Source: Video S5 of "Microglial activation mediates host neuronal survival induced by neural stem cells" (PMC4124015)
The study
The authors culture 250 µm brain slices from adult ICR mice with or without mouse embryonic NSCs on the other side of a porous membrane, and ask how the NSCs affect neurons and resident microglia in the slice.

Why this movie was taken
It is one of three single-cell examples used to illustrate how microglial behaviour was scored. Microglia in live slices were labelled with fluorescent isolectin B4 (Alexa Fluor-IB4) and imaged by confocal microscopy with a 20× objective, at about 35°C. Stacks of about 10 optical sections were rendered in 3D in Imaris. Single panel: one cell inside a perspective wire-frame box. The related figure suggests a mock-treated slice (no NSCs), but the caption does not say so. Scale bar 30 µm. The printed clock runs from 0 to about 54 min; about 19 distinct frames imply roughly 3 min steps, although the methods state 5 min intervals and 4 h sessions.

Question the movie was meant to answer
Does this microglial cell change position or shape over time, and if so how much?

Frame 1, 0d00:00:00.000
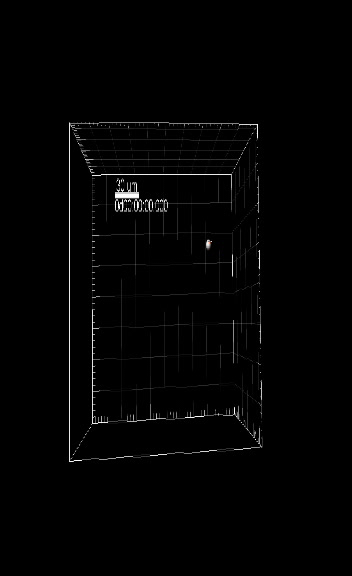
The system is a resident microglial cell, the brain's own macrophage, in a cultured slice of adult mouse brain. In intact brain, microglia usually hold their cell bodies still while fine, branched processes extend and retract, sampling neurons, synapses and vessels. Slicing damages tissue and raises extracellular ATP. In other acute slices, microglia lose branches and become more reactive within hours of cutting (PMC11604457), and the ATP/ADP receptor P2Y12 steers processes toward injury. Some reactive microglia become amoeboid and crawl by remodelling actin. The study asks whether NSCs across a porous membrane, presumably acting through secreted factors, alter this behaviour; this cell probably comes from a slice without NSCs, as a baseline.

The movie reports where this cell's body is, and probably nothing about its form. The smooth, shaded ball, about 5 µm across once the squeezed display is corrected, matches the balls that ride along tracks in the paper's companion trajectory movies, so it is almost certainly a position marker placed on the lectin-labelled cell. In a companion movie of a mock-treated slice, isolectin B4-positive bodies are irregular and roughly 10 µm across. The absence of an arbor here therefore cannot mean that the microglia has retracted its processes; in other slice cultures, isolectin-exposed microglia stay ramified (PMC3082564). The small nub beside the ball, with a differently shaded band at its base, is probably part of the cell's track, which the companion movies draw in full from the first frame. One frame cannot tell whether the cell is moving or resting.

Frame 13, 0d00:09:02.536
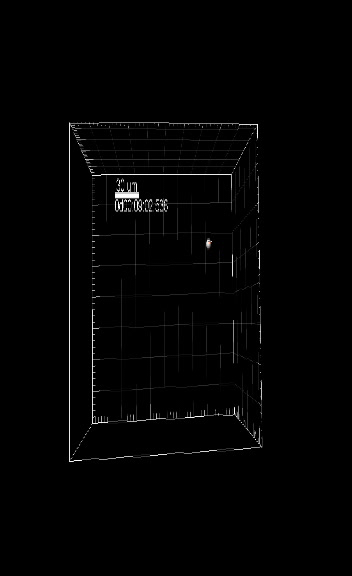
The microglial cell essentially holds its place over these nine minutes, with its tracked position shifting by only about 0.5-0.6 µm. That averages less than 0.1 µm/min, far slower than the 0.22-0.32 µm/min of highly mobile reactive microglia in acute slices from prion-infected mice (PMC12782555). A shift this small could be a slight settling of the cell body, the start of slow crawling with actin pushing one end forward, or movement of the whole slice. With a single cell shown there is no neighbour to check against, and in companion slice movies the whole field moves by up to about 2 µm between comparable time points. Sustained movement in the same direction would favour crawling only if neighbours stayed behind.

The nub and the band at its base stay fixed while the ball shifts beside them, as a static drawn track should and a cell process should not. The apparent roughness at one end of the ball comes from the track lying across it, so it says nothing about a leading edge.

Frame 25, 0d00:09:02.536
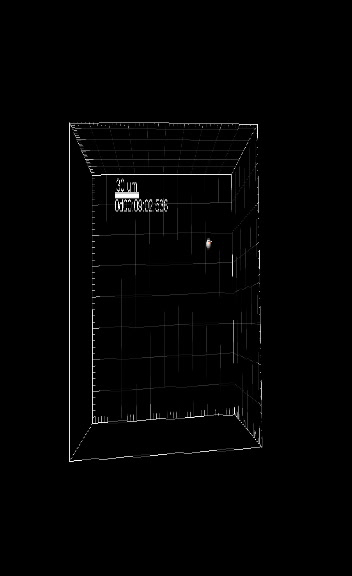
The microglial cell gives no new information here, because the printed clock still reads 9:02 and this is the same time point held on screen. Its marked position is unchanged, but this stillness cannot be counted as a pause in movement, since no biological time has passed.

The question left by the last note therefore stays open: the shift of about 0.5 µm could be the start of crawling, a slight settling of the cell body or drift of the slice. Because the marked position stays steady while the same time point is repeated, playback flicker is unlikely to explain that shift, though slice drift, refocusing between stacks and error in placing the marker are still possible. Nine minutes between positions is also long enough for a microglia to extend and withdraw a process unseen.

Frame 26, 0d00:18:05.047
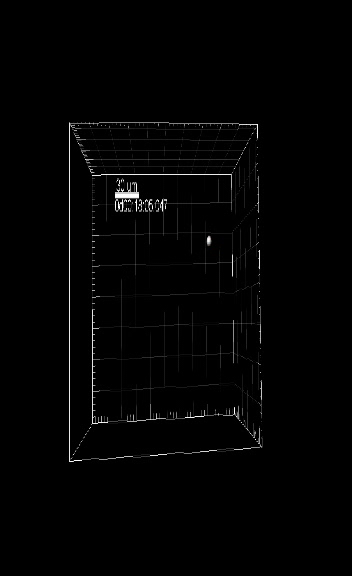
The microglial cell's tracked position now shifts by about 1.8-1.9 µm in nine minutes, continuing the direction of the earlier, smaller shift. The average is about 0.2 µm/min, just below the 0.22-0.32 µm/min of highly mobile reactive microglia in acute slices from prion-infected mice (PMC12782555), so for this one interval the rate is within reach of slow crawling. A crawling cell would push its front with actin and pull up its rear with myosin, but the marker shows neither end. Movement of the whole slice could produce the same shift: in companion slice movies of this study the labelled field moves together by up to about 2 µm between time points. One interval cannot separate the two, although continued crawling would be expected to keep carrying the cell on.

The nub and its band are no longer visible now that the ball overlies them. This is not evidence of process retraction; the cell's drawn track is most likely hidden by the marker.

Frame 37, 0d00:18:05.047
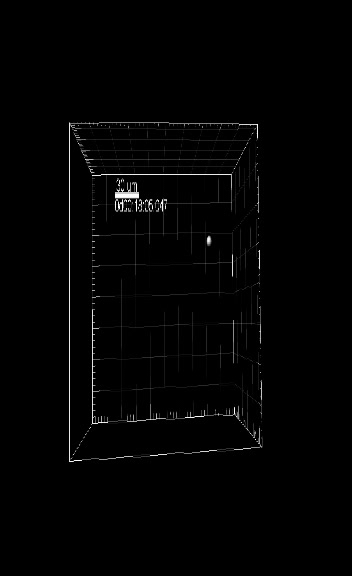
The microglial cell shows no new behaviour, because the clock still reads 18:05 and this is the same time point held on screen. Its unchanged position cannot count as a pause, and whether the cell is crawling or the slice is drifting remains open. The track stays hidden throughout the hold, so its disappearance is not playback flicker.

The ball seen here without the track across it is smooth and, after correcting the squeezed display, round and about 5 µm across. A rounded microglia would look round too, but so would a marker on a cell of any shape. The missing front and rear therefore give no evidence against directed crawling; only the path of the cell can speak to that, and so far it has run about 2.3-2.5 µm in 18 minutes.

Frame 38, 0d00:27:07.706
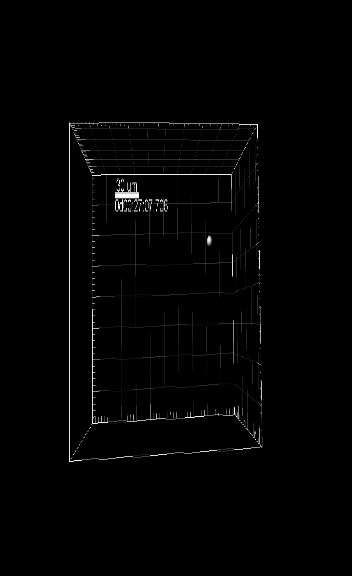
The microglial cell largely stays where it was over these nine minutes, so the earlier shift did not grow into steady crawling. Its tracked position moves less than about 0.5 µm, mainly sideways, whereas continuing at the previous rate of about 0.2 µm/min would have carried it nearly 2 µm.

A steady slice drift would have kept carrying the cell along, but real drift is uneven: in companion slice movies, the whole field moves almost 2 µm between some time points and only a few tenths between others. A burst of slice movement followed by a lull therefore fits as well as a crawling cell that stopped. If the cell did move by itself, it probably lacks a lasting front-rear polarity of actin and myosin to drive it forward. A pause between crawling steps, an out-and-back excursion between these time points, or movement in depth remains possible.

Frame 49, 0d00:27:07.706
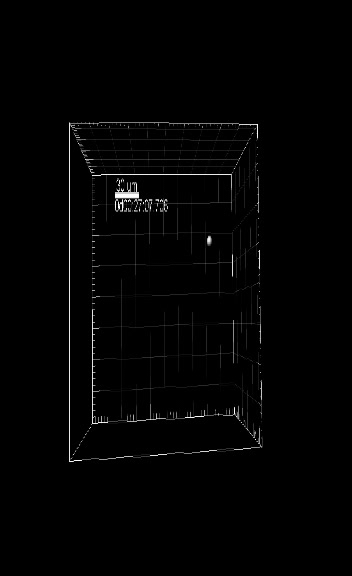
The microglial cell gives no new behaviour here, because the clock still reads 27:07 and the same time point is being held. Its unchanged position adds nothing to the evidence for a nearly stationary cell, which still rests on the comparison between 18 and 27 minutes.

Several states would leave the marker in place. A surveying microglia holds its body still while its processes move; a cell tethered to its surroundings, or one that is not polarising its actin and myosin, would also stay put. An unhealthy or dying cell would do the same, because isolectin B4 marks surface sugars and does not report viability. The marker shows neither processes, adhesions nor membrane condition, so these cannot be told apart. New displacement at later time points would argue for a motile cell only if neighbouring cells stayed behind.

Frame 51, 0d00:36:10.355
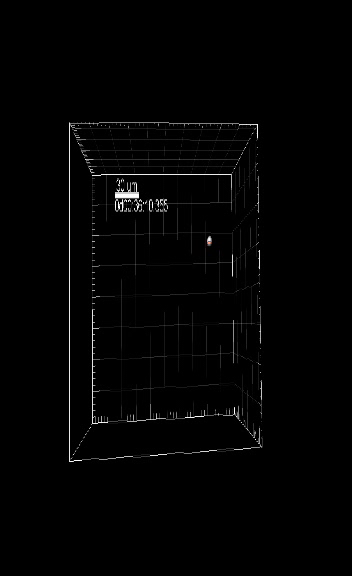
The microglial cell again stays close to where it was, moving about half a micrometre since 27 minutes and less than 1 µm since 18 minutes. That is well below crawling speed, and the small sideways component continues the same way as before, which either slow slice drift or a slow creep of the cell could give. Stationary bodies are normal for surveying microglia in intact brain, but those cells keep moving their processes; here processes are not shown, so surveying cannot be assessed.

A differently shaded band now crosses one half of the ball. It lies where the band sat at the start of the movie, so it is most likely a fixed piece of the cell's drawn track showing in front of the marker, not a protrusion or engulfed material. Its return may mean that the marked centre has moved slightly away from the viewer since 27 minutes, so the cell or the slice may be shifting a little in depth as well.

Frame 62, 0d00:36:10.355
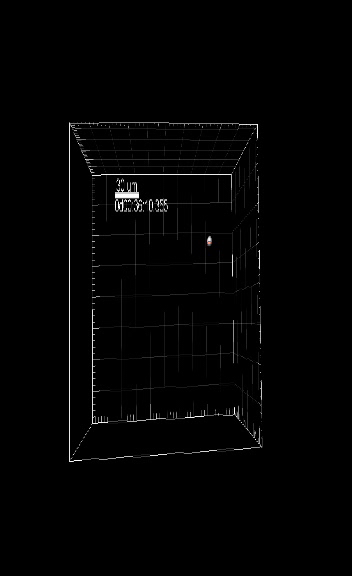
The microglial cell shows no new behaviour, because the clock still reads 36:10 and this is the same time point held on screen. Its unchanged position cannot count as further stillness; the evidence for a nearly stationary body still rests on comparing 18, 27 and 36 minutes.

The band across one half of the ball stays fixed through the hold, so it is not playback flicker. A drawn track remains the likeliest reading, and the band should not be taken as a change inside the microglia. Whether this cell is resting and surveying, unable to polarise its actin and myosin, or unhealthy is still open, because a marker that follows the cell's centre would look the same in each case.

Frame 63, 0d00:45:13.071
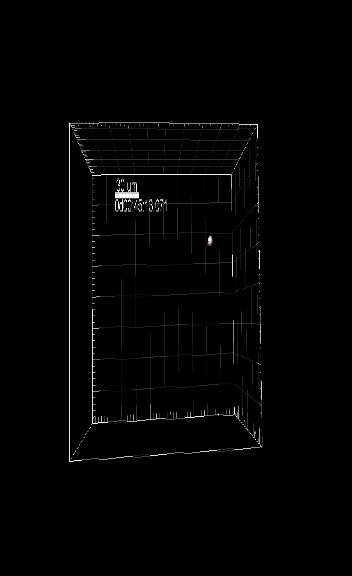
The microglial cell still makes no clear crawl: over these nine minutes its tracked position shifts about 0.7-0.8 µm, almost entirely sideways, or less than 0.1 µm/min. The sideways part runs the same way as in every earlier interval, so small shifts are adding up rather than cancelling, as random jitter of a stationary cell body should. Slow creep along a weak actin-myosin axis could do this, but so could gradual movement of the slice, which in companion movies carries whole fields of microglia several micrometres in an hour. The shift is therefore weak evidence that the cell is alive and motile.

The band that crossed the ball is now mostly covered, and a faint patch is exposed at the edge the cell is moving away from. That is where the early part of a drawn track should lie, and it fits fixed track better than material carried inside the microglia. The ball's slight lean comes from this patch beside it, not from a change in cell shape.

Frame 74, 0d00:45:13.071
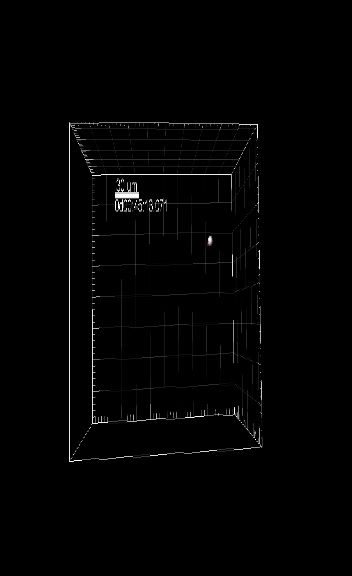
The microglial cell shows no new behaviour, because the clock still reads 45:13 and this is the same time point held on screen. Its marked position stays the same, so the sideways shift of about 0.7-0.8 µm since 36 minutes is not playback flicker. Slow creep and a slight slice shift both remain possible, and the hold cannot count as further stillness.

The patch at the ball's lower edge changes slightly in strength although no biological time has passed, so small differences in it say nothing about the microglia; its fixed place, not its brightness, is what marks it as drawn track. Whether the cell is resting or unhealthy is still unresolved.

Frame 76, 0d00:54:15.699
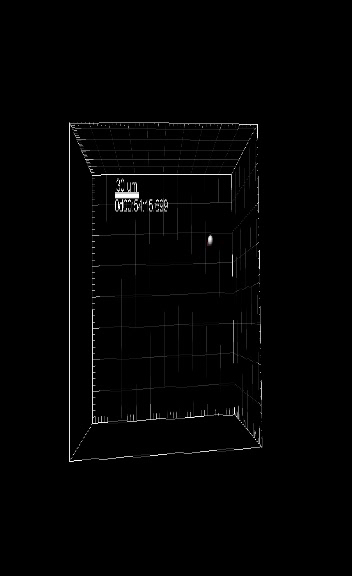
The microglial cell ends the sequence close to where it began, after a last shift of about 0.5-0.6 µm in nine minutes. Over 54 minutes its tracked position has moved about 3.7-3.9 µm in total, a fraction of a typical microglial body. About 2.3-2.5 µm of displacement came before 18 minutes and another 1.7 µm since, most of it sideways in one direction. The average of about 0.07 µm/min is several-fold below highly mobile reactive microglia in other acute slices (0.22-0.32 µm/min, PMC12782555).

This answers the movie's question about position: the cell body barely moves. It probably lacks a lasting actin-myosin polarity strong enough to carry it away. Even this small displacement may not be its own, because whole fields of labelled cells in companion slice movies move 2-9 µm in an hour. Shape is not answered, since the ball is a marker of nearly constant size, about 5 µm; its return to a smooth form only means that less of the track lies across it. Rest and poor health remain indistinguishable, and processes could still be moving. The faint patch where the cell came from is still most likely the early part of its track.

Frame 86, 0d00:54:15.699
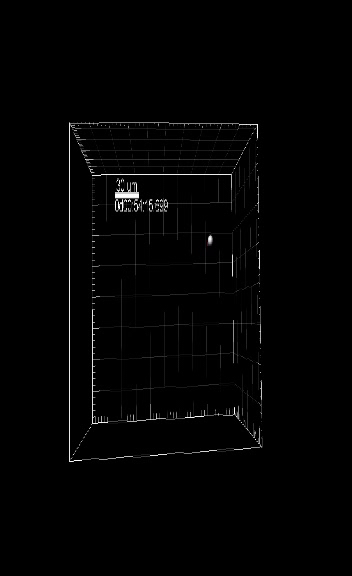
The microglial cell shows no new behaviour, because the clock still reads 54:15 and this is the same time point held on screen. Its marked position is unchanged, and slight changes in the patch beside the ball with no biological time passing have no biological meaning.

The movie therefore supports a narrow conclusion: this cell's body stays within about 4 µm of its start over 54 minutes, by its own slow movement, by slice drift, or both. Because a ball stands in for the cell, neither a retracted, amoeboid state nor a branched, surveying one is established. The paper's companion trajectory movies are titled as locomotory and motile microglia, and the locomotory cell travels tens of micrometres, so this cell is presumably the stationary example. One cell, whose treatment the caption does not state, cannot show whether NSCs change microglial motility; that needs many cells compared between slices with and without NSCs.

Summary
Microglia are the brain's resident macrophages. In intact tissue they usually hold their bodies still while fine processes survey their surroundings. In other slice preparations, damage signals such as ATP can redirect their processes, and some reactive cells round up and crawl using actin and myosin. Here isolectin B4 labelled surface sugars so that the cell could be found; it does not report activation or viability. What the movie shows is almost certainly a position marker: a smooth ball of nearly constant size, about 5 µm across, like the balls that ride on drawn tracks in the companion trajectory movies.

The clock shows seven time points, nine minutes apart. The cell's marked position shifts about 0.5 µm by 9 min and a further 1.8-1.9 µm by 18 min, the largest step. From then on it moves only about 0.5-0.8 µm per interval, mostly sideways in one direction. The nub at 0 and 9 min, the band at 36 min and the patch at 45 and 54 min are most likely fixed parts of the track, covered and uncovered as the ball moves.

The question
The movie answers the question about position, and not the one about shape. The cell's net displacement over 54 min is roughly 3.7-3.9 µm after correcting the squeezed display, or about 0.07 µm/min. Highly mobile reactive microglia in acute slices from prion-infected mice average 0.22-0.32 µm/min (PMC12782555). Perspective and unseen movement in depth make the figure approximate. The cell is presumably the stationary example, since the companion movies are titled as locomotory and motile cells. Neither body shape nor processes can be read from a marker, so an amoeboid state, retraction or surveying is not shown. Nor is any NSC effect, from one cell of unstated treatment.

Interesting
First, the movement may not be the cell's own. In the paper's companion movies of whole slices, labelled cells move together by about 2-9 µm in an hour, in uneven bursts, which is enough to explain both the step before 18 min and the later creep. Whether this track was corrected for drift is not stated. Confidence that drift could account for it is moderate. Subtracting the mean movement of neighbouring cells or vessels would test it, with actin or myosin inhibitors as a further test of any remaining creep.

Second, the sideways shifts share one direction through 54 min, where jitter around a fixed point should cancel. If this survives drift correction, the cell may have a weak, lasting polarity, perhaps toward a damage signal. Confidence is low. Longer tracks at shorter intervals, with and without P2Y12 block, would show whether the direction persists.

Third, a body that stays put fits two opposite states: a surveying cell with active processes, or a damaged cell with none. Confidence in either is low. Raw stacks, membrane-targeted GFP or CX3CR1-GFP, a viability dye, and local ATP to test whether processes still respond would separate them.

